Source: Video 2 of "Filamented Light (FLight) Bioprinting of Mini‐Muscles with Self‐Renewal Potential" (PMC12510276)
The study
The authors use filamented light (FLight) bioprinting to encapsulate mouse Pax7-nGFP primary myoblasts in hydrogels, mainly an unmodified collagen-fibrinogen mixture, culture them in growth and then differentiation medium to make mini-muscles, and test their function and response to injury.

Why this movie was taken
It is part of the basic functional description of the differentiated constructs, with no electrical stimulation or drug mentioned for this movie. Two panels, from time-lapse confocal scans: left (BF), bright-field view of myotubes; right (Ca2+), the calcium indicator Rhod-2 AM, brighter when it binds calcium, with intensity shown in false colour (apparently dark blue low, through green and orange, to white high; no colour bar is visible). Recordings were made at 37 °C, at about 130 ms per frame. The movie file repeats many frames, so its frame count is not real time. No clock or scale bar is visible; the exact culture day is not stated.

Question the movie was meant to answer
What do the unstimulated myotubes do over time in bright field and in calcium signal, and how do the two compare?

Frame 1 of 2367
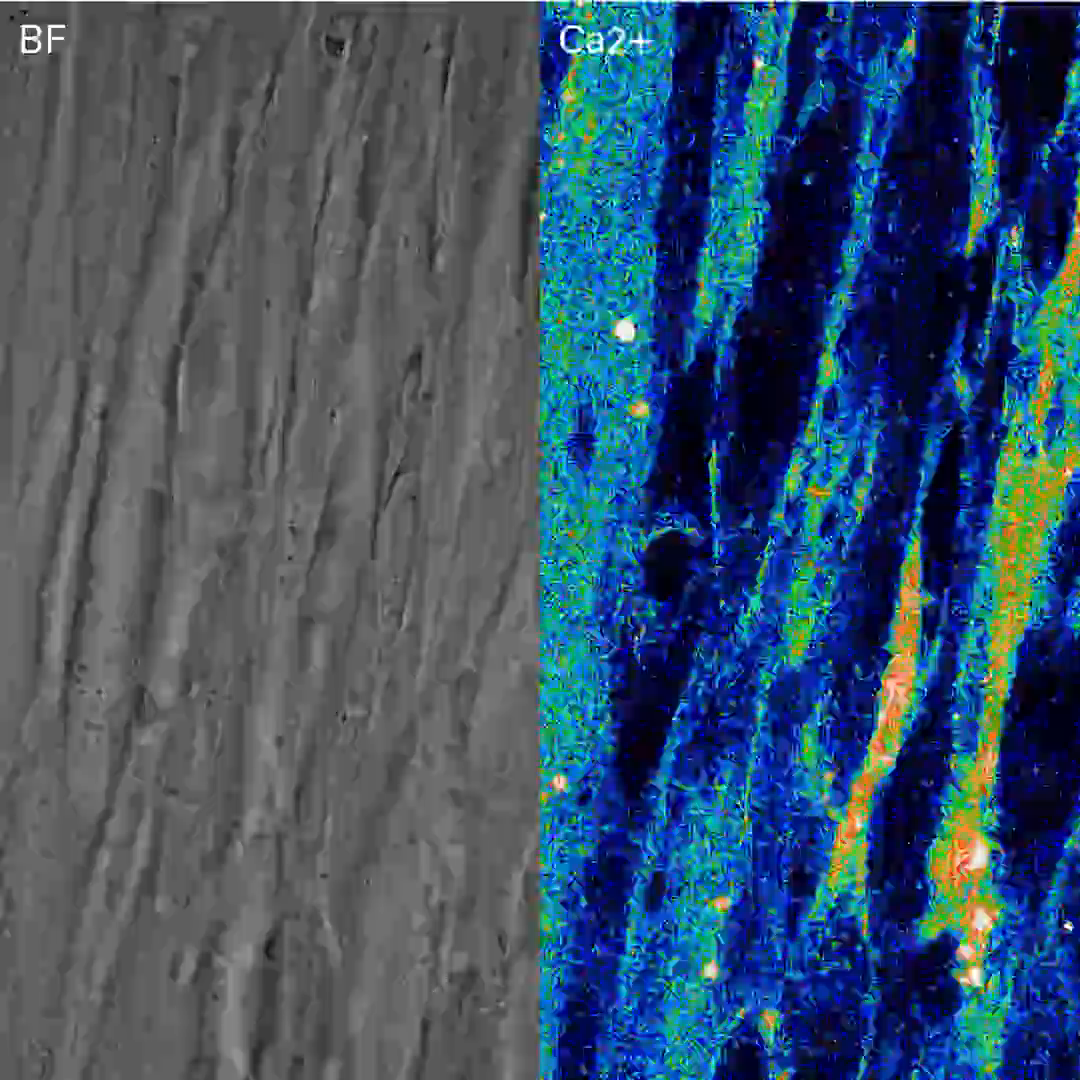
The tissue is a bed of muscle fibres grown from mouse Pax7-nGFP primary myoblasts that have fused into long myotubes inside a printed gel. In bright field the myotubes lie nearly parallel, as expected if FLight's filamented gel guides them along one axis.

In skeletal muscle, depolarisation of the membrane is sensed by Cav1.1, which opens RyR1 on the sarcoplasmic reticulum. The released calcium binds troponin C and lets myosin pull on actin, and SERCA then pumps it back. Cultured myotubes often do this spontaneously, without nerve. The movie asks whether these unstimulated cells do so, with Rhod-2 reporting calcium and bright field reporting any shortening.

At this moment the myotubes differ widely in Rhod-2 signal. Two slender myotubes are high along much of their length, a broad neighbour is intermediate, and others are low. The two could be caught mid-transient, but Rhod-2 is not ratiometric, so dye loading, thickness or focal depth could equally explain it, and only change over time will decide. The small, rounded, very bright spots are probably dying cells, debris or compartmentalised dye, since Rhod-2 AM tends to collect in mitochondria. A single frame cannot show whether any myotube is contracting.

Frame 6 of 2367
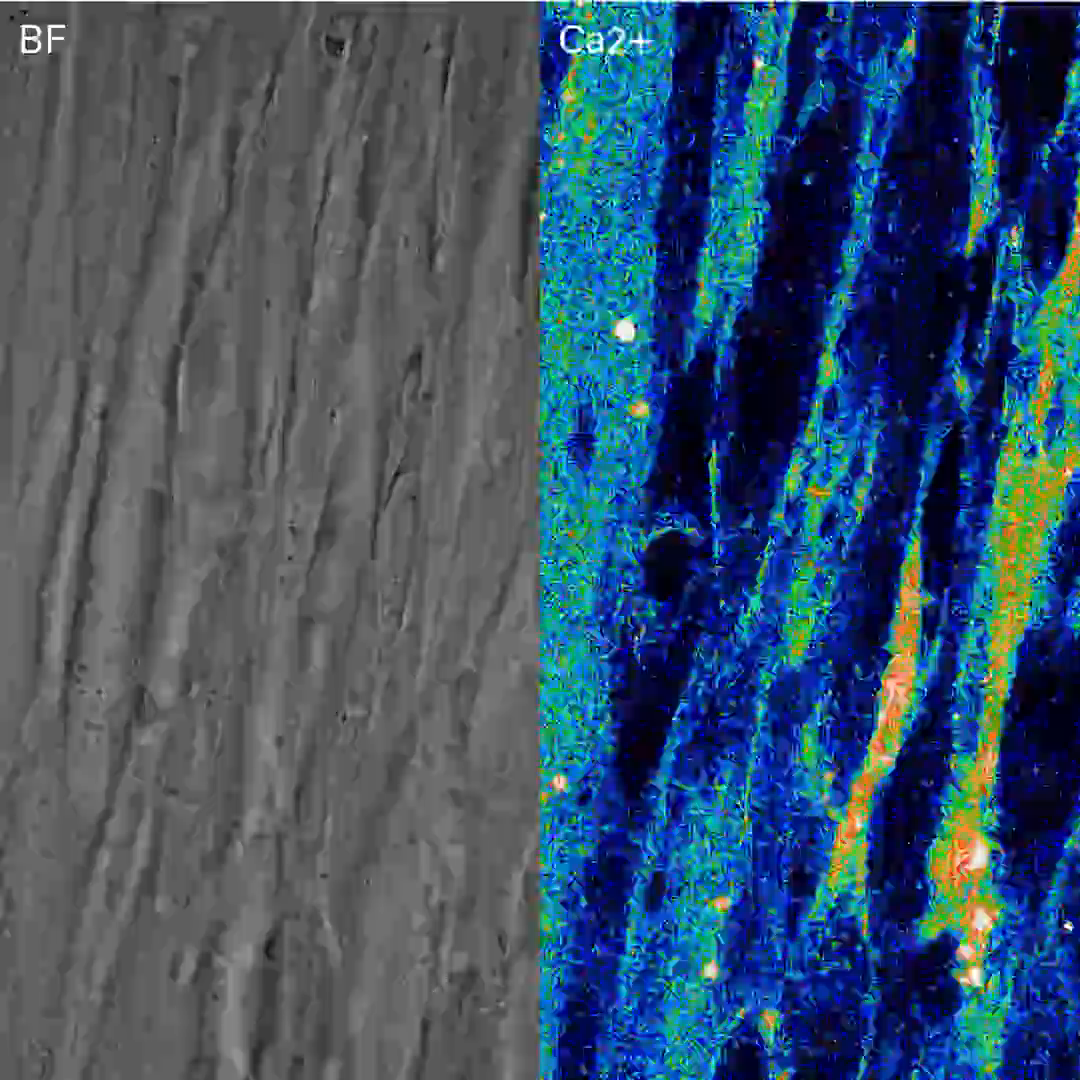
The myotubes show no change in either calcium or shape: the same two remain high in Rhod-2 along their length, their neighbours keep their levels, and none shifts or shortens in bright field. Even the fine grain of the Rhod-2 signal is the same, which independent scans would not reproduce, so this is almost certainly one scan repeated by the file, with little or no real time elapsed.

The stillness is therefore not evidence that the myotubes are at rest, or that the two bright ones hold calcium high. The choice between a transient caught partway and a steady difference in dye loading, thickness or resting calcium stays open. In skeletal muscle generally, a twitch transient rises within milliseconds and decays over tens to hundreds of milliseconds, so at about 130 ms per scan, a brief one could appear in only one or a few distinct scans.

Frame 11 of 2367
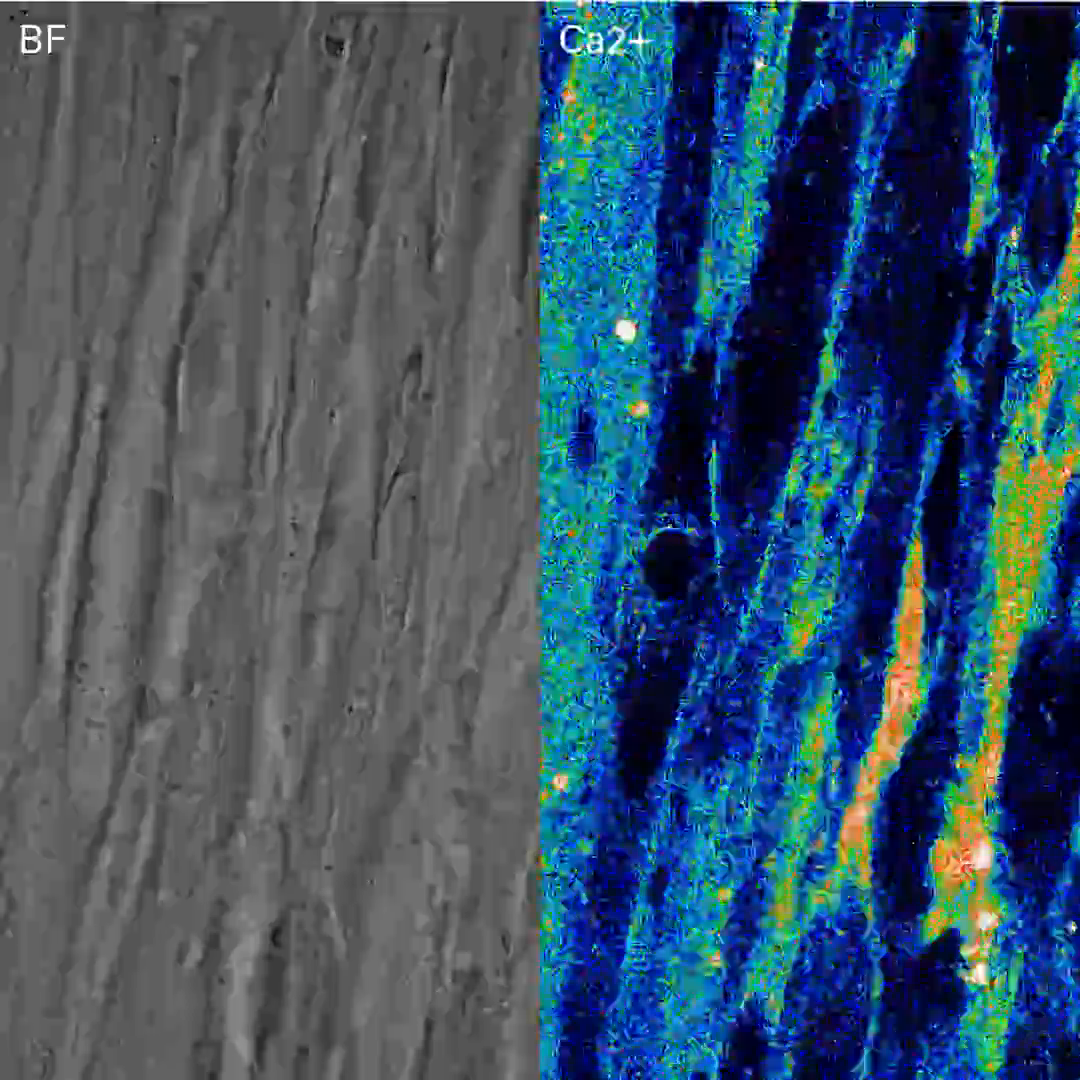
One myotube has probably just fired spontaneously: a slender cell beside the shorter of the two bright myotubes goes from near background to intermediate-high Rhod-2 along its visible length in a single step. The shorter bright myotube also becomes somewhat brighter and more even toward its lower end, while the longer one and the broad cell farther away hold their levels, so this is not a field-wide intensity change. If the step is one real scan (about 130 ms), such a rise fits an action potential triggering RyR1 release along the cell rather than a slow calcium wave.

Small bright bodies nearby shift slightly along the fibre axis, and bright-field contours in the lower tissue change subtly, suggesting a contraction that tugs on neighbours. Movement could also carry a myotube into the focal plane, so some brightening may not be calcium; a fall in signal with the cell still in place would support a transient.

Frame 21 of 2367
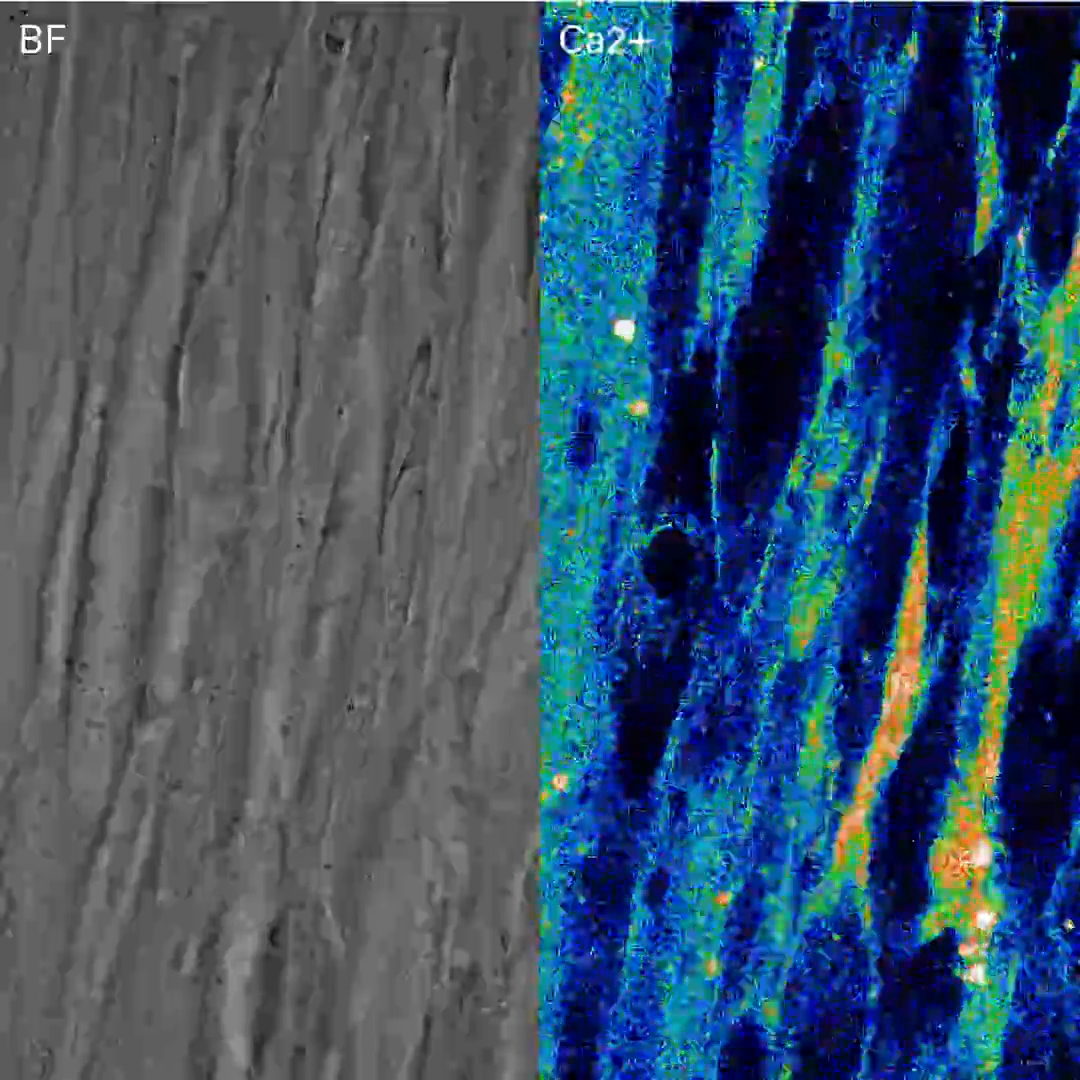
The myotube that probably fired is now clearing calcium from its lower length, while the upper length of the central slender myotube, which had stayed dim in the firing scan, now brightens and widens. The lower Rhod-2 signal loses about half its rise in a single step, one new scan of about 130 ms, which fits SERCA pumping calcium back into the sarcoplasmic reticulum after a twitch. The upper and lower lengths could be one cell, or two cells firing one after the other. A simpler possibility is a single event: if each scan is drawn line by line, the upper length may have been scanned just before the cell fired and the lower length just after.

The tissue is also moving. In both channels the slender myotubes around and above the active cell are displaced, while the broad myotube farther away barely moves. Such uneven displacement argues against stage drift and for force passing between attached cells. The upper length widens on one side while its other edge stays almost in place, so sideways shift alone does not explain the new signal, but movement into focus could add to it. The shorter bright myotube stays high, so its signal still looks more like a steady difference than part of this event.

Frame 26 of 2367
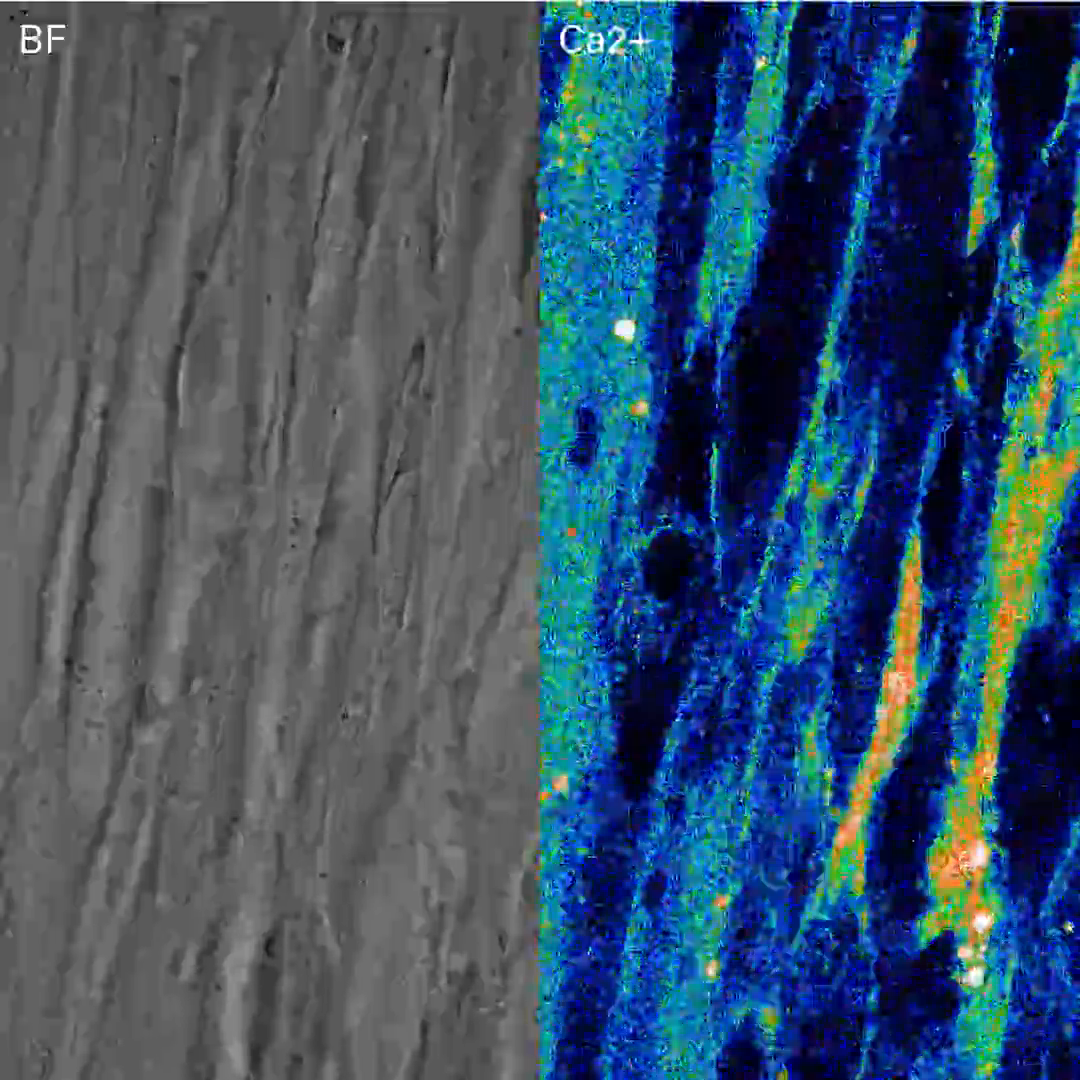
The active myotube is still clearing calcium and the tissue around it is settling after the twitch. Rhod-2 drops further in its lower part, which was still intermediate and now falls to its quiet level, close to background except for a thin streak and a short raised patch that were there before it fired. A decline over two successive steps fits SERCA uptake better than a single slip out of focus, although the cell is also moving, so focus may contribute.

The upper length of the central slender myotube, bright and broad in the last scan, falls back in one step to a narrow, straighter line. Upper and lower lengths are therefore both quiet within about 130 ms of each other, as expected if they belong to one cell or to two cells active together. At the same time the slender myotubes shift sideways toward the broad myotube, which stays in place with its bright spots, and nearby bright-field contours move with them. This return as calcium falls fits relaxation.

Both bright myotubes move slightly yet stay high in Rhod-2, so mechanical displacement here does not require a comparable calcium change in the cell being moved.

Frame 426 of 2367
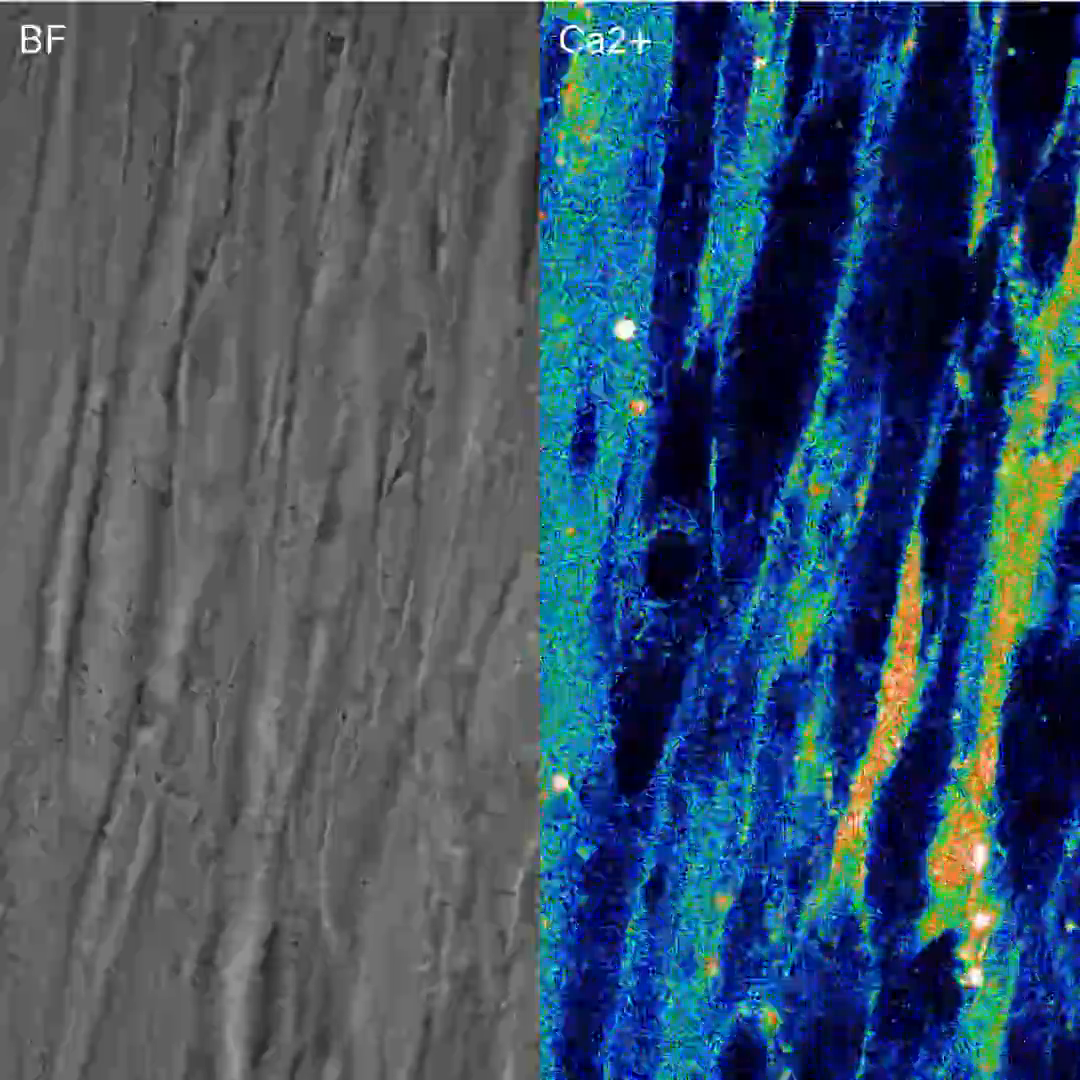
The same slender myotube is now firing rhythmically: since the first twitch it has fired about 18 more times, and each time the lower length beside the shorter bright myotube jumps in Rhod-2 and falls back to the same low level, as it has now. Events come about every 2.8 distinct scans, which is roughly 0.36 s, or 2.7 per second, if each scan took about 130 ms and none was dropped. Such a recurrent rise in one place strengthens the case for repeated RyR1 release and SERCA reuptake. The brightening extends upward into the central slender myotube, sometimes in the same scan and sometimes in the next, so the two may be one continuous cell or neighbours active together.

Between events the tissue keeps the same layout and alignment in both channels, so the contractions leave no visible tearing or lasting shortening. The broad myotube and the two bright ones keep their earlier levels, which favours steady differences in dye loading, thickness or resting calcium over prolonged transients. What triggers each event is not visible; cultured rat myotubes without any neurons fire spontaneous action potentials and contract (PMC5095645), so intrinsic excitability is a plausible source.

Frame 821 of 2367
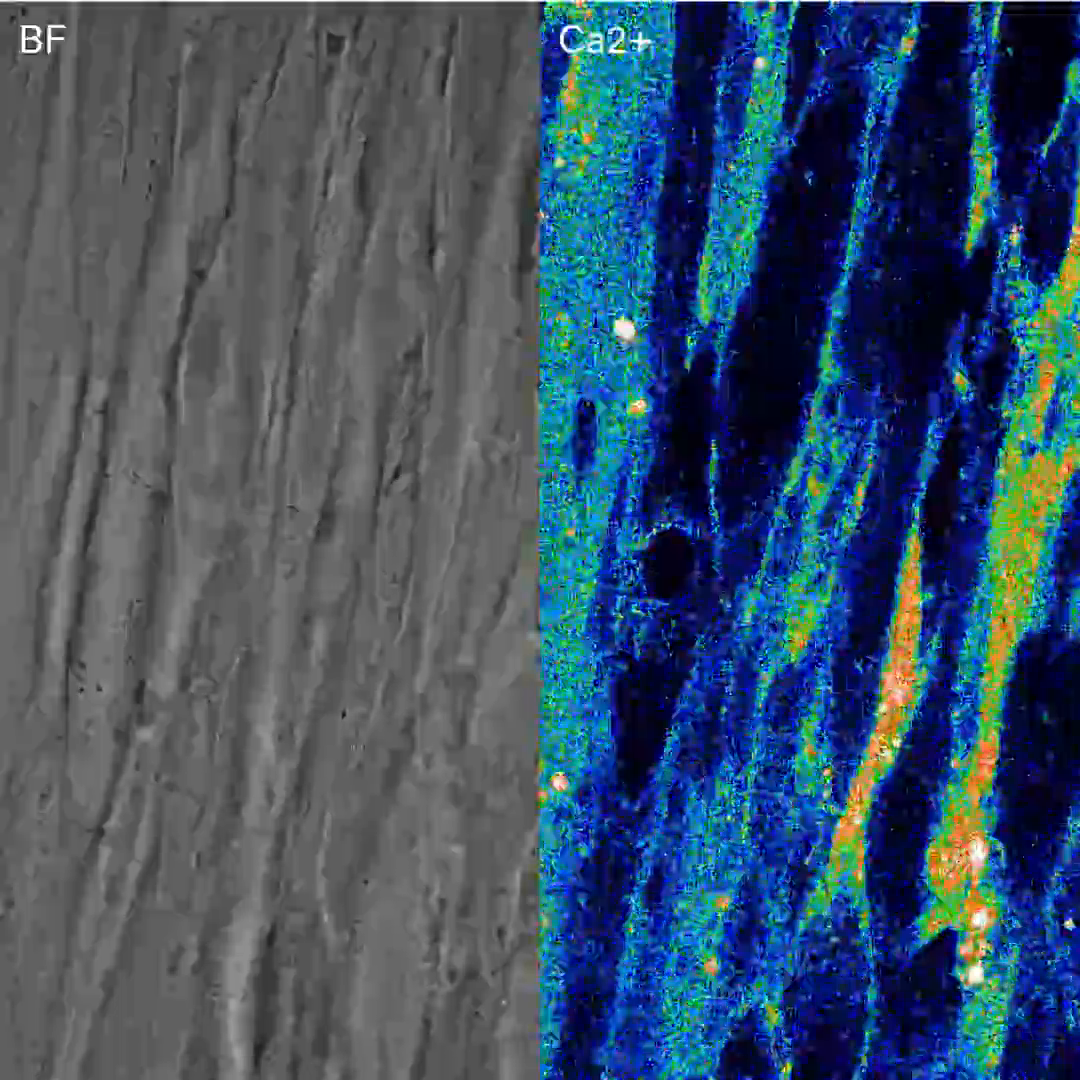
The same slender myotube beside the shorter bright one still fires and recovers. Its lower length jumps from low to intermediate-high Rhod-2 in what looks like one step, then returns to its earlier low level within a scan or two. The central slender myotube brightens more weakly and shifts slightly with it, while both bright myotubes stay high and the broad one stays intermediate throughout.

About 18 events fill this stretch, at the same spacing of roughly 2.8 scans as before and reaching the same peak level. Between events, calcium signal and cell layout match the earlier quiet state. There is no visible stepwise build-up of calcium, spread to new cells or lasting shortening, so SERCA reuptake is probably keeping pace with RyR1 release, and attachments are holding. Activity confined to one or two cells suggests a local trigger, probably their own excitability, rather than a tissue-wide signal.

The file holds each scan for several frames but does not loop earlier ones: later scans have their own fine grain. These are therefore new cycles, and the rhythm is genuinely persisting.

